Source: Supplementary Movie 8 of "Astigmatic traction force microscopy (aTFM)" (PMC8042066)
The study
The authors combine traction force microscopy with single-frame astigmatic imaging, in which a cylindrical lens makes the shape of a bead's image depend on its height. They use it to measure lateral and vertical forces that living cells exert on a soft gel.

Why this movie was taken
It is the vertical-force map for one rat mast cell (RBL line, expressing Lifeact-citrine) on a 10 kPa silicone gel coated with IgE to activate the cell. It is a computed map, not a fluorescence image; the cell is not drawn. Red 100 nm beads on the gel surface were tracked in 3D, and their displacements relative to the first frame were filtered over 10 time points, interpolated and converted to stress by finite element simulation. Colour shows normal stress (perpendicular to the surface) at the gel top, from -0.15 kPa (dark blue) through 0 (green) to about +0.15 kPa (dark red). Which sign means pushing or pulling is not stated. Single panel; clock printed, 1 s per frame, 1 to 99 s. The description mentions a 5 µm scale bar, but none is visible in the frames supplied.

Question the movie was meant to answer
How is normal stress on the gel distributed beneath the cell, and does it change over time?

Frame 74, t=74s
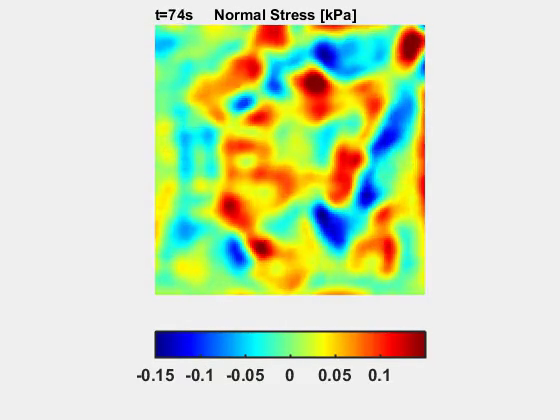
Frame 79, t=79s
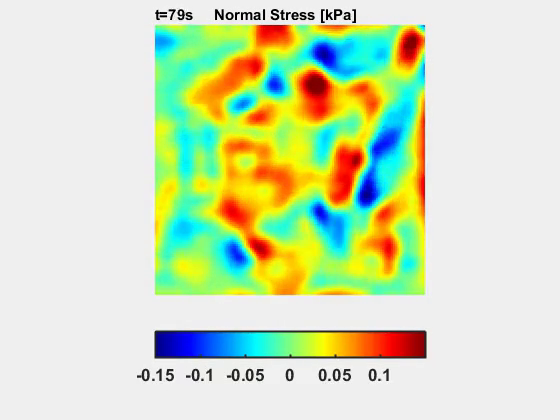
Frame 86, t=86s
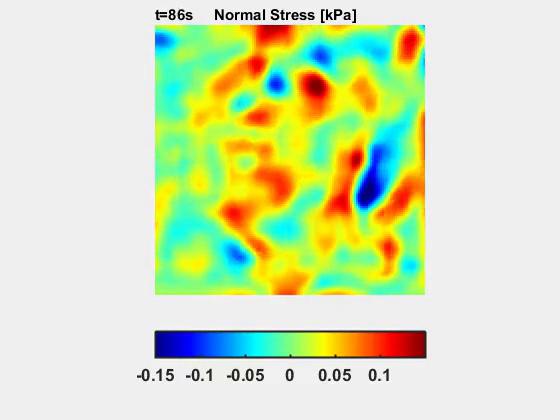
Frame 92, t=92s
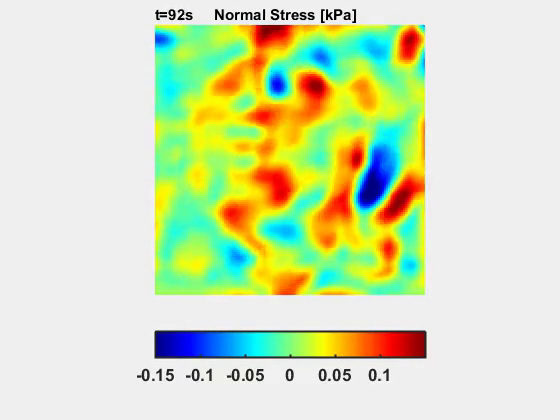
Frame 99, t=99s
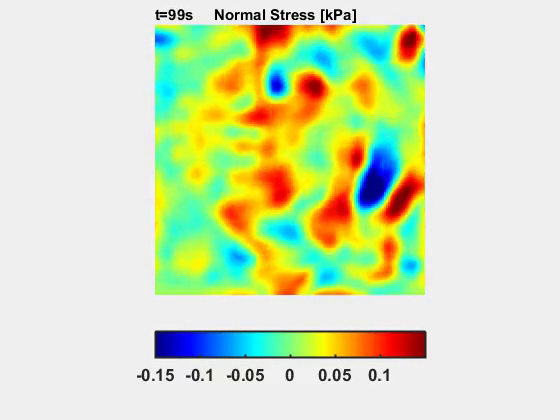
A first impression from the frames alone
A vertically loaded site collapses and reverses sign instead of only relaxing. Seen: the core stays near the lower scale limit for most of 50-71 s. It eases from 74 s, is a small remnant at 82 s, and is slightly positive by 85-86 s. The area is clearly positive at 99 s. Simple relaxation should return the stress toward the first-frame state, near zero. Crossing zero needs a new opposite load, or release of a downward load that was already present at 1 s. Earlier notes report that lateral stress in the companion map persists there. Inference: the cell may switch an attachment from pressing to pulling without detaching. The quick crossing in 10-point-filtered data makes bead loss a serious alternative.

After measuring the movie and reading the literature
Stress patch flips sign, possibly one bead's error
Under one spreading mast cell, one 4-micrometre patch of the computed vertical-force map changes from strong downward to moderate upward stress within about 15 seconds, but the fast part is only as large as the height uncertainty of a single tracking bead, so a switch from pushing to pulling is not shown.

The decisive tests cannot be run: raw bead heights and positions are not public, and there is one event in one published cell. What follows separates what is seen from what is inferred.

Seen: the patch does cross zero. It sits near -0.15 kPa at 50-65 s, eases from about 73 s, reaches zero at 84 s and ends at +0.075 kPa. It is the only patch going from below -0.08 to above +0.04 kPa; looser limits give two smaller ones, all in the same direction. The rest of the map does not jump then, so a whole-image focus or drift step is excluded. Positive stress means the gel moves up: displacement predicted from the stress map agrees with the displacement movie, r 0.74-0.95.

Inferred: a switch from pressing to pulling would be attractive, with shear nearly constant (0.120 to 0.122 kPa across the jump). But slow easing is followed by a two-frame jump, the strongest local step after 20 s, which needs only about 23 nm relative to the surroundings. The paper's axial uncertainty under a cell is 22 nm, with 53 Pa in stress, and its noise map spans the same colour range. The patch has the negative rim expected when one bead's height is interpolated. Stress off the cell is 34-51 Pa rms here. I therefore put an error of one or a few beads at about 50%.

Several measurements oppose that. The patch, 13.8 um2, is about four times a one-bead patch at the stated density; it fits only if beads are locally three to four times sparser, which I could not check. Its net-force ratio, 1.37, is nearer a true load patch (1.02-1.28 at 2 um) than one bead at nominal density (0.25-0.32). The total change, about 53 nm relative to the ring, exceeds one sigma and persists. The single fixed pattern with 98% of variance and the steady shear fit either reading. The displacement movie disagrees with the stress map at this site before 82 s, but sees it at a grazing angle.

Bead loss is mostly answered by Methods, since only beads tracked throughout were kept. All values are relative to frame 1, so a crossing cannot establish absolute pulling. The paper plots this map in Fig. 3h without comment. The nearest opened paper, PMC9189428, reports indentation with local elevations under monocytes. The observation stands for this one patch; the mechanical switch cannot be told from these data.

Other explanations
1. Real local change, a relative dip being lost and replaced by upward pull as the contact contracts (about 30%). For: gradual start at 73 s, persistence, large area, net-force ratio nearer a true patch, paper's late global rise. Against: jump is about one bead uncertainty, negative rim, no clear jump in Movie 6, 1 event.
2. Release of a load already present at 1 s (about 15%). All values are relative to frame 1, so absolute sign is undefined; a crossing then needs no new pull. Not testable here.
3. Bead lost or reassigned (about 5%). Methods keep only beads tracked throughout and drop overlapping ones, against disappearance; a linking swap remains possible.
4. Global drift, focus or splice: rejected, as with the site excluded the map has no exceptional step.
5. Display scaling: rejected for the crossing, as 74-99 s values at the site are within scale. Clipping hides the true depth at 45-65 s.

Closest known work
PMC9189428 (opened, passages; nearest known besides the source): 2.5D traction of podosome-forming monocytes, cell-wide indentation plus local upward elevations. Same: push and pull coexist under one immune cell. Different: other cell and gel, and the passages read do not describe a fixed site reversing. What would be left as new is only that reversal, in 1 patch of 1 cell, unverified. PMC8042066 (opened): the source; same data plotted, no reversal described. Search abstracts only: PMC10202956 (periodic podosome protrusion and retraction, the known class if this is real); PMC6599028 (local actin-protrusion forces at the immune synapse); PMC8775276 (2.5D methods differ in handling noise); PMC12251289 (TFM rarely accounts for displacement error).

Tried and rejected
Global step or drift. Widespread reversals. One-bead model at the paper's nominal density: too small and too little net force; acceptable only at an assumed lower local density. White-noise simulations depended on density: 22 nm noise at 0.3/um2 gives 175 Pa std, more than the movie, and 19 um2 of reversals; 7 nm gives 55 Pa and 1.8 um2; at 0.07/um2 neither gives reversals (0 um2). One run each, so no p value was drawn. Decoding height at the site from the 3D plot: agreement over the map is good late (r 0.94-0.95 at 90 and 99 s), but the site is on the far slope of a bump. The occlusion margin runs from +0.5 px (hidden, 60 s) to -1.5 px (visible), so Movie 6's lack of a dip is a conflict left unresolved, not proof. The 'off-cell' figures use a hand-set ellipse.

